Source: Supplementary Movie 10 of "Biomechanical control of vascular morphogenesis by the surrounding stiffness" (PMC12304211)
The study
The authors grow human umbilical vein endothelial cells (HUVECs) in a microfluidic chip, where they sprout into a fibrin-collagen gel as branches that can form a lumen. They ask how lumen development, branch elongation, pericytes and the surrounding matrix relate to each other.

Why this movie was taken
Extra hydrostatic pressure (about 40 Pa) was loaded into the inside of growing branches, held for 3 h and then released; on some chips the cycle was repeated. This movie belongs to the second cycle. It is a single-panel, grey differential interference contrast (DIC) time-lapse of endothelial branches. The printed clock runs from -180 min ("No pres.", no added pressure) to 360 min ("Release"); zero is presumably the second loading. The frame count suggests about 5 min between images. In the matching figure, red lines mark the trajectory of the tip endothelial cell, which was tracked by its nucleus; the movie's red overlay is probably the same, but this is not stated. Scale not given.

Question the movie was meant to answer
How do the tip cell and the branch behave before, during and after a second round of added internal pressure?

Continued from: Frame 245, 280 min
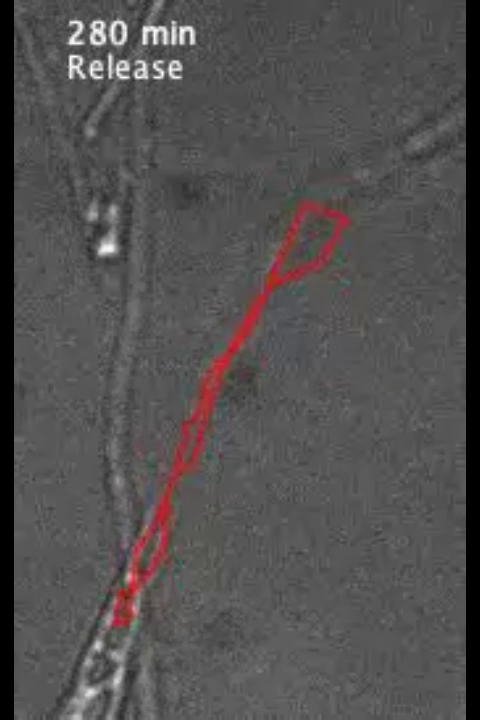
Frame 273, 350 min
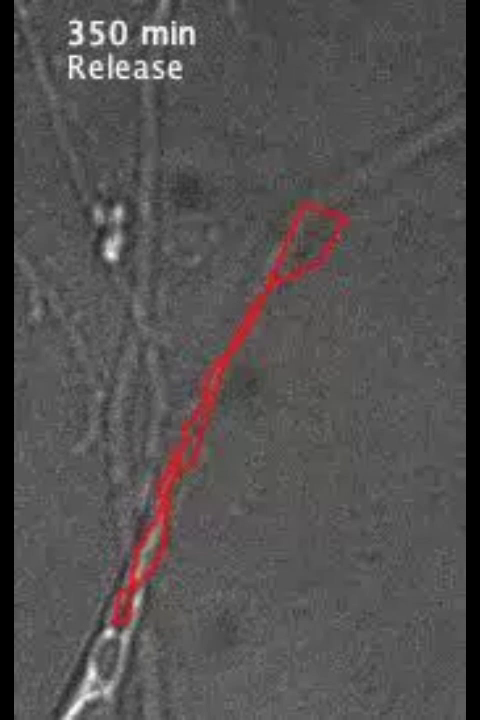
With the pressure off, the tip cell keeps re-invading along its old route, now bringing more of itself behind the front. The overlaid trajectory thickens further ahead by 300–315 min and gains a little more by 350 min, roughly two fifths of the way back. Pale material fills the path behind it from about 315 min, so the cell body, or a thicker process, probably follows the protrusion. The stalk slims over the same period, to about a fifth narrower than when the pressure was loaded. Together this fits relief of a pressure-related brake, with the branch lengthening as it thins, but spontaneous recovery remains possible.

Behind the tip cell, the mottled compartment becomes one smooth oval with sharp walls by about 310–315 min. Lumen pockets may have merged, or a vacuole or cell border may have come into focus. The oval stays close behind the start of the trajectory, so the tip again outpaces any visible lumen.

The neighbour's strand fades near the branch while thin processes from other cells extend toward it from 300–315 min; one side twig is present by 310 min, persists to about 330 min and is gone by 340 min. Protrusion is thus active in several cells, whose pressure exposure is unknown.

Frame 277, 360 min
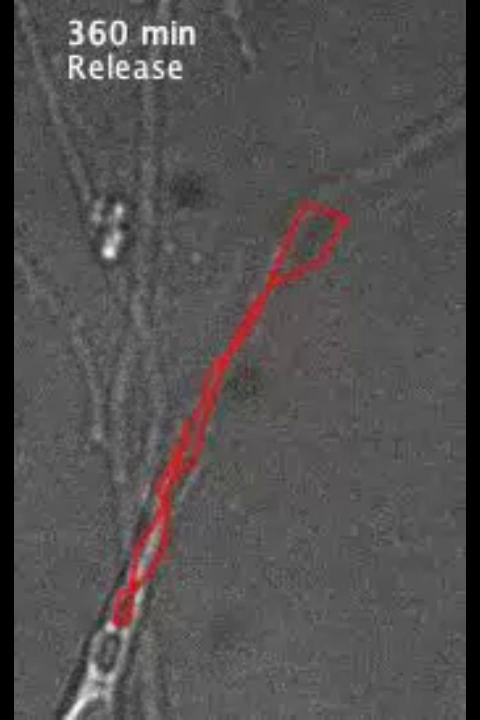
Three hours after release, the tip cell is still edging forward along its old route, without another surge. The trajectory gains slightly by 360 min, bringing the leading end back nearly half of the way it had lost, and a pale edge shows beside the path, so a thicker process or cell body probably now occupies it.

Just behind the trajectory's start, the oval shortens from its rear and its interior becomes mottled, while its front barely moves. A lumen pocket or vacuole may be shrinking as the surrounding cells shift, but a nucleus or focus change would also fit, so my merging-pocket idea remains weak.

A nearby process loses its hooked end, and another reaches into view far ahead, so protrusions keep remodelling elsewhere.

Across this cycle, the branch advanced before loading, retreated under pressure nearly twice as fast as it had advanced, and re-invaded after release. Its stalk kept its width for the first half hour or so of loading, broadened by about 15% as the tip withdrew, narrowed promptly on release and stayed slim during re-invasion. This fits a reversible pressure brake in which the stretched wall holds the tip cell back, perhaps through membrane tension or contractility. However, the retreat began before any measurable widening and paused before release, and one branch without an unreleased control cannot prove cause.

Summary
An endothelial sprout advances when its tip cell extends protrusions, grips the gel and draws the following cells forward; stalk cells can enclose a lumen whose pressure loads the wall. Without added pressure, from -180 to about 0 min, the tip invaded. Side processes came and went, and by -50 min the front had turned onto a new path. After loading at 0 min, the branch did not visibly balloon at first, but its front shortened within 10 min, had withdrawn behind the bend by 25–35 min, and then retreated along its own route nearly twice as fast as it had advanced, passing behind its starting position by 115 min. Meanwhile the stalk slowly broadened, by about 15% by 115–150 min. The tip rounded into a cap by 135 min, collapsed to a narrow end around 165 min and then paused. On release the stalk narrowed within five minutes; a small front spread from 190 min, a slender process emerged by 225 min, and the tip regained nearly half the lost distance by 360 min as the stalk slimmed further. A brake through membrane tension, contractility or weakened adhesion is plausible, but none was measured.

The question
The movie answers partly. The branch's behaviour is clear: it advances before loading (-180 to -5 min), retreats and then widens during pressure (10 to 165 min), and narrows and re-invades after release (185 to 360 min). The frames at 35, 135, 185 and 360 min show this best. Cause is less certain, because the retreat paused before release and this branch has no unloaded control of its own. Companion movies help: in Supplementary Movie 9 an unloaded control branch keeps advancing over the same clock, and in Supplementary Movie 8 another loaded branch retreats with a rounded lumen and re-extends after release. In an earlier on-chip study at higher pressure, branches also widened, failed to elongate, then shrank and re-elongated on release (PMC9098626). The tip cell itself is harder to follow, because no nucleus is resolved and the trajectory, which gains a point only every 15 min, mostly matches the leading end once pressure is on and sometimes runs ahead of any visible cell. Lumen behaviour is ambiguous in DIC, made worse by a sudden change in image quality at loading, and the first cycle of this same branch is not shown.

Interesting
First, the retreat began before the stalk measurably widened. The front shortened by 10 min, whereas broadening appeared only after about an hour. A small stretch below DIC resolution may be enough to disturb protrusion, or widening may partly result from cells packing in behind the retreating tip. I am fairly sure of the order and unsure of the meaning. Membrane-tension and leading-edge reporters, with a luminal dye, would separate these.

Second, the tip largely re-invaded its old route (270–360 min). The gel may retain a proteolysed channel or aligned fibres, or a thin retraction fibre may have remained. I am fairly sure of the path, unsure of the cause. Reflection imaging of collagen, membrane labelling and protease inhibition during regrowth would test this.

Third, the retreat stopped around 165 min, under pressure, after an abrupt narrowing. The tip cell may have adapted, or reached firmer anchorage after losing grip on one flank. The timing is clear, the mechanism speculative. Longer loading with myosin and adhesion reporters, plus ROCK inhibition, could test this.

Fourth, after release the tip advanced while the oval, lumen-like compartment stayed behind. Protrusion may therefore restart without lumen extension. My confidence is moderate for the separation but low for lumen identity. Luminal dye with VE-cadherin, apical and nuclear markers in 3D would settle it.

